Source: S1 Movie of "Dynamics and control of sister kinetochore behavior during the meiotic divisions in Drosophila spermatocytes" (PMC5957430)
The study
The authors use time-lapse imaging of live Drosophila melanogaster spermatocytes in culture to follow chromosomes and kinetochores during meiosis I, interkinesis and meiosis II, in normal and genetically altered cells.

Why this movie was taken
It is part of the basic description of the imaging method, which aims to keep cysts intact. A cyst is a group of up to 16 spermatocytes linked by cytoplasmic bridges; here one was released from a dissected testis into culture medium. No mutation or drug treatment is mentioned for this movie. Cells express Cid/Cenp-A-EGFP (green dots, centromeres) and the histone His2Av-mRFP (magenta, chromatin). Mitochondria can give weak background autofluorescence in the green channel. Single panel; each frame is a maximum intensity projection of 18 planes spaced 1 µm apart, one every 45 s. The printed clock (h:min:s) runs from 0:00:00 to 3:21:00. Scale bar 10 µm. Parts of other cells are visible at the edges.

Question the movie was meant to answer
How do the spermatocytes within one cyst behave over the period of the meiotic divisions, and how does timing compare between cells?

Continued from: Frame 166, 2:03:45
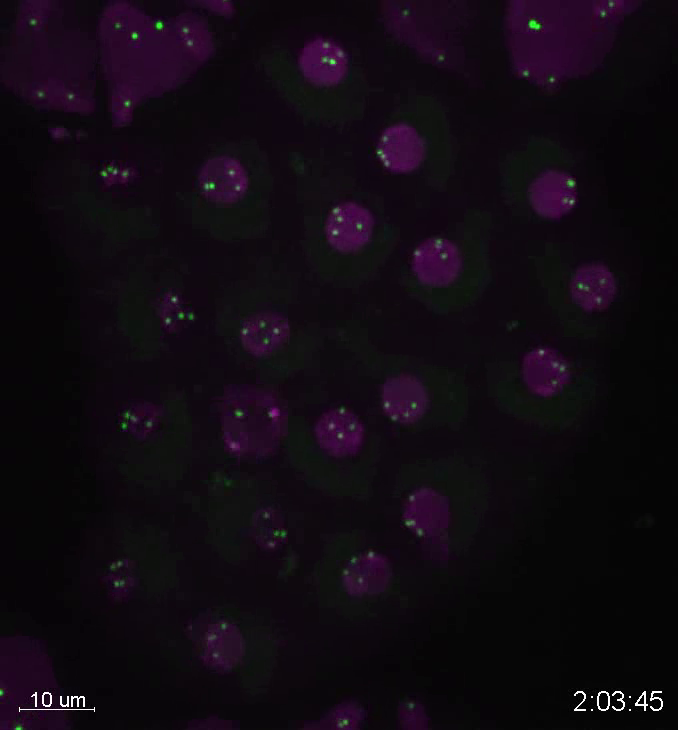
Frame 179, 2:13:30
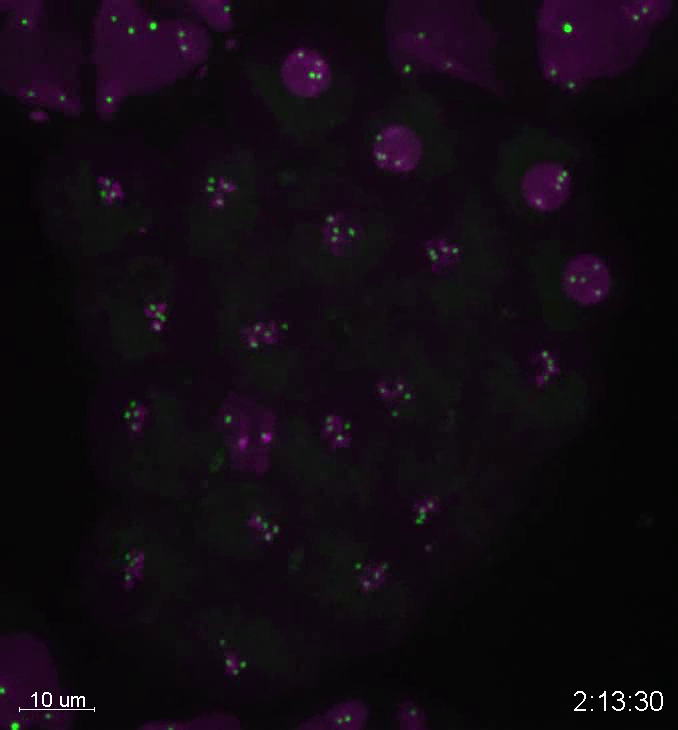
Meiosis II entry now spreads through most of the cyst. Ten more secondary spermatocytes lose their smooth nuclear His2Av haze: the second upper-left and centre-left nuclei by about 2:05–2:07, the central, lower and bottom ones by about 2:07–2:09, and an upper-middle one only by 2:13:30. Four nuclei at the top and right remain smooth. They include both daughters of the right cell, the last to divide in meiosis I, so the delay appears to pass through interkinesis. Entry already spans more than 15 minutes, so the second division is no better synchronized than the first.

In cells that have entered, chromatin compacts into small clusters, and the centromeres keep rearranging. The second upper-left cell's two outlying Cid spots rejoin the cluster, while one stays outside in the centre-left cell, probably reflecting microtubule capture and ongoing congression. The upper-left cell's bar opened into a rounder cluster, so it was not a stable plate. Sister centromeres are still not convincingly resolved, and no anaphase II is visible.

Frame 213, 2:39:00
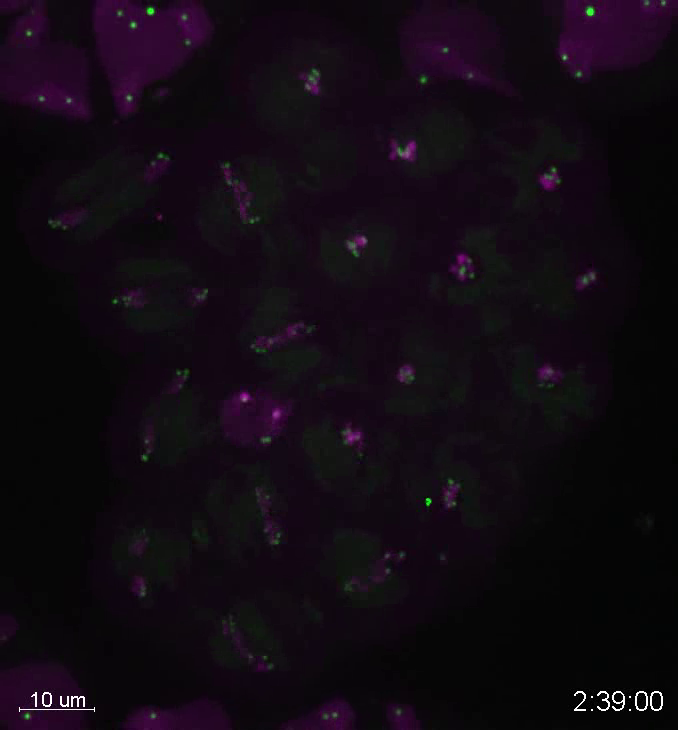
The cyst has begun anaphase II, so sister chromatids are now separating. The last nuclei to enter lose their smooth His2Av by 2:18, except the far-right one, at about 2:22. Among the tracked daughters of the twelve resolved cells, entry spans about 18 minutes, against 13–14 in meiosis I, so asynchrony widens only modestly. The far-right nucleus, possibly a daughter of the small spermatocyte that faded last in meiosis I, is again the latest.

Chromosomes gather into compact clusters, in which the round Cid spots draw out into short streaks and doublets before the chromatin splits. This fits sister kinetochores being pulled toward opposite poles, as described for metaphase II in other work (PMC4847790). The upper-left cell then splits by 2:30:00, middle-left and left follow by 2:34:30, and six more left and lower cells by 2:39:00. Anaphase comes about 31–32 minutes after histone loss in the leaders, so left-first timing again probably reflects entry.

Cid spots lead at both ends of each stretched array while chromatin trails between them, as expected once separase removes the remaining sister cohesion. The spots are fainter and more numerous than the four seen before, so sister centromeres have parted. The upper-left sets are already about 14 µm apart. The other ten cells keep compact clusters, without clear segregation, and the somatic-looking nucleus remains uncondensed.

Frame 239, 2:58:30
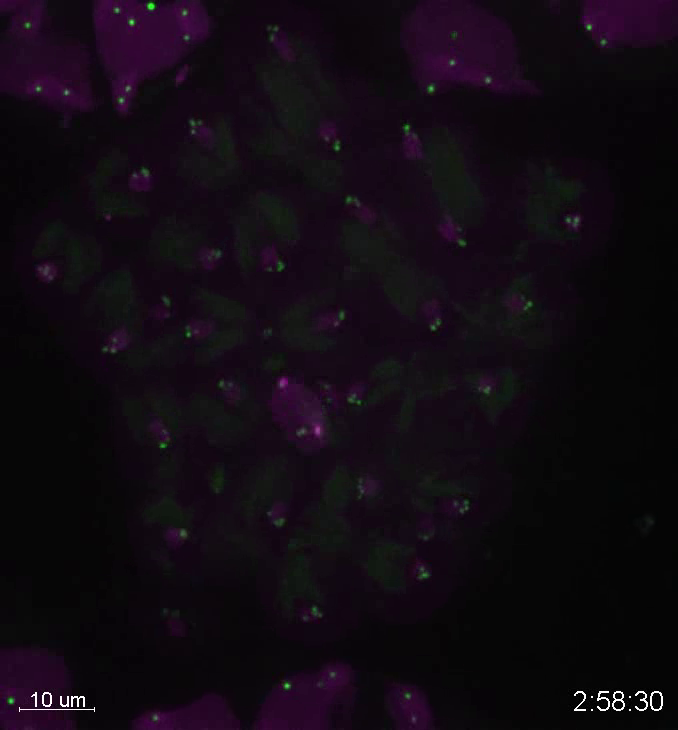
The cyst is completing anaphase II, and its earlier cells are already dividing their cytoplasm. The lower two central cells begin separating sisters by 2:42:00, the central and right-central cells by 2:45:45, and the top and upper-middle cells only around 2:49–2:52. Anaphase II onset therefore spans about 20 minutes, wider than in meiosis I, with the left-first bias kept. The central cell's sets are now about 17 µm apart. At the right edge several cells show just one set, probably because their partners left the imaged depth, so their anaphase timing is unclear.

Cid spots lead each set, with about four where resolvable, as expected for haploid complements. The probably mitochondrial autofluorescence, stretched as strands between the sets, narrows and parts first in the leading upper-left cell, by about 2:44–2:46, and in the middle-left cell by about 2:47. The second upper-left cell is an hourglass at 2:51:45 and parts by about 2:56. Cytokinesis thus follows anaphase order again. Earlier sets round into small, dim masses, suggesting early spermatid nuclei are forming.

The somatic-looking nucleus becomes two-lobed at times, with one chromatin focus per lobe, but shows only one clear Cid spot. Two overlapping nuclei or one deforming nucleus remain possible.

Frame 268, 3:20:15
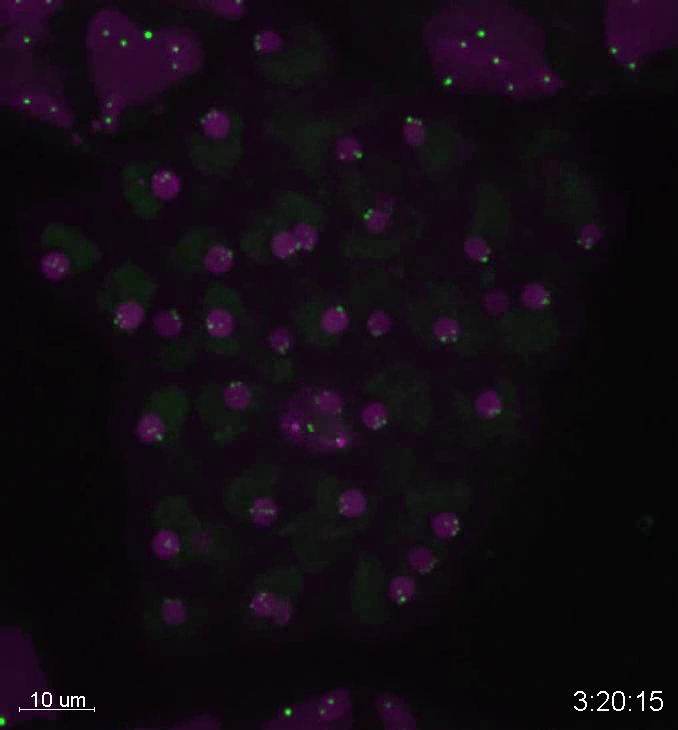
The cyst leaves meiosis II and its haploid daughters become early spermatids, completing both divisions in just over three hours. Chromatin masses of roughly 2.5–3 µm become smooth, round nuclei, about 4 µm across in the leading left-hand cells, and His2Av brightens within them, as expected if new envelopes import histone while chromatin loosens. Left and central nuclei change first, many by about 3:09. Several at the upper right remain smaller at 3:20:15, with Cid spots tightly clustered at one rim, so the asynchrony of meiotic entry persists to the end. In the more advanced nuclei, the centromeres spread out.

Continuous autofluorescent bands in the late-dividing top and upper-right cells part into separate patches, consistent with cytokinesis. In the left-hand cells, wedges round up into one compact body beside each nucleus. These are probably mitochondria gathering toward a nebenkern, the fused mitochondrial derivative of spermatids, although its structure is unresolved.

The somatic-looking nucleus stays uncondensed, and neighbouring cysts remain in prophase I.

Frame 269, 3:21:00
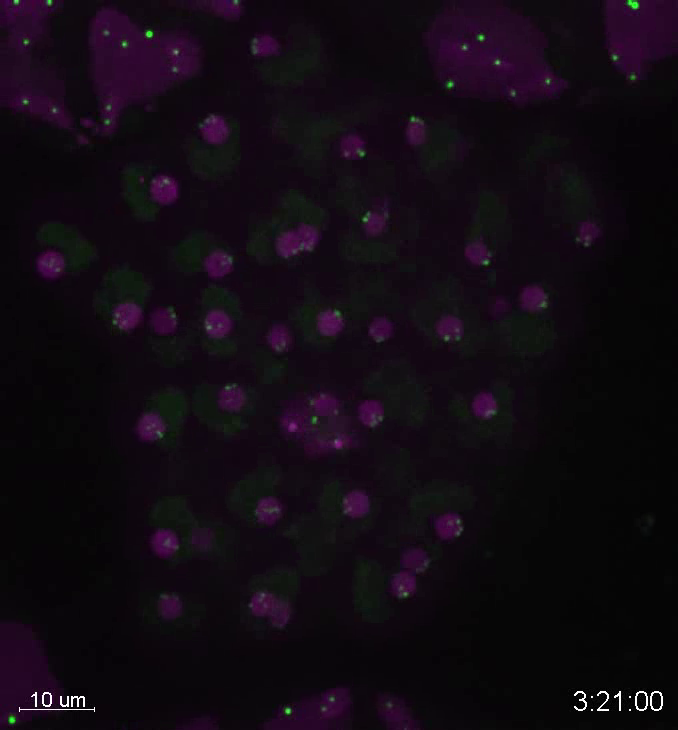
The early spermatids do not visibly change over these last 45 seconds. That fits nuclear rebuilding being gradual, a matter of many minutes like the swelling in interkinesis. The His2Av-filled nuclei stay smooth and round, about 4 µm across on the left. Several at the upper right remain nearer 3.5 µm, with Cid spots still bunched at one rim, so the movie ends with the cells that divided late still behind.

One dim nucleus at the right fades while another at the lower left becomes clearer, most likely because they drift through the imaged depth. Roughly 35 germ-cell nuclei are visible, fewer than the 48 expected from twelve resolved spermatocytes, so some daughters are probably outside that depth; this is not evidence of failed division. The compact autofluorescent bodies, probably mitochondria, keep their places beside the nuclei, and whether they fuse into a nebenkern remains unresolved.

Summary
Spermatocytes of one cyst carry out two divisions without visibly desynchronizing into separate programs. Twelve well-resolved cells enter meiosis I one after another (about 0:08 to 0:22), as diffuse nuclear His2Av is lost and chromatin condenses; a small, partly imaged nucleus follows at about 0:24. Bivalents congress, some regrouping on the way, and homologs separate between about 0:36 and 0:49:30. Cid spots lead, with about four per set where resolvable, as expected if sister kinetochores act as one unit. Autofluorescence, probably mitochondrial, then parts into wedges, consistent with cytokinesis.

Daughter nuclei round up and swell from about 4 to 6 µm during interkinesis (roughly 1:06 to 1:55), keeping centromeres on one side. Smooth His2Av is lost again between about 1:55 and 2:22, probably as Cdk1 activity rises and envelopes become permeable. Chromosomes regather, Cid spots draw out into streaks and doublets as if sister kinetochores were pulled apart, and sisters separate from about 2:30 to at least 2:50. By 3:21:00 the haploid products have small, round nuclei, many beside a compact autofluorescent body.

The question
The movie answers this clearly for the broad behavior: all twelve resolved spermatocytes complete meiosis I, and the cyst proceeds to early spermatids, but only in rough synchrony. Entry spreads over 13–14 minutes in the twelve cells in meiosis I and about 18 minutes in their tracked daughters in meiosis II (about 23 with a far-right nucleus of uncertain parentage); anaphase onset spreads over about 13 and then about 20 minutes. Intervals within cells are far more uniform: every cell takes roughly 27–29 minutes from histone loss to anaphase I, and 111–118 minutes from the first histone loss to the second. Left-hand cells tend to lead throughout. At 0:40:30 some cells have split while others have not; at 1:26:15 all are in interkinesis; at 2:13:30 four nuclei lag. The large nuclei at the field edges, probably of other cysts, stay in prophase at 3:21:00. The answer is partial for meiosis II, because some daughters leave the imaged depth and one cyst cannot show typical variation.

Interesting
1. Timing order persists across both divisions. The left cell leads both, the right cell's daughters are among the last, and in six pairs that could be followed the two daughters enter meiosis II within about 1.5 minutes of each other. Cells may inherit a delay, or share a cyst-wide gradient of cell-cycle regulators through their bridges; daughters also lie close together, so position and lineage are not separated here. I am confident of the order but unsure of the cause. Tracking many cysts, with a Cdk1 or cyclin B sensor and a bridge marker, would test whether timing follows lineage or bridge connections.

2. Anaphase I comes after a nearly fixed interval, even in a cell that congressed slowly. A timer-like control is possible, and other work describes the spermatocyte checkpoint as not stringent (PMC8870657); alternatively, all cells may satisfy it well before anaphase. I am fairly confident of the interval but not the mechanism. Comparing cells with delayed attachment, with and without checkpoint proteins, would test it.

3. Centromeres stay on one side of interkinesis nuclei and only gradually spread as these swell. Anaphase polarity may be passively retained, or centromeres may be tethered to the envelope. I am fairly confident of the retention. Imaging lamin and centrosomes, and depolymerizing microtubules in interkinesis, would help separate these.

4. Daughter nuclei of the left and right cells draw closer after meiosis I, by roughly 3–5 µm. Spindle disassembly and cell rounding probably cause this; stage drift or tilt is less likely but possible. I am moderately sure. Tubulin and membrane markers with three-dimensional tracking would test it.

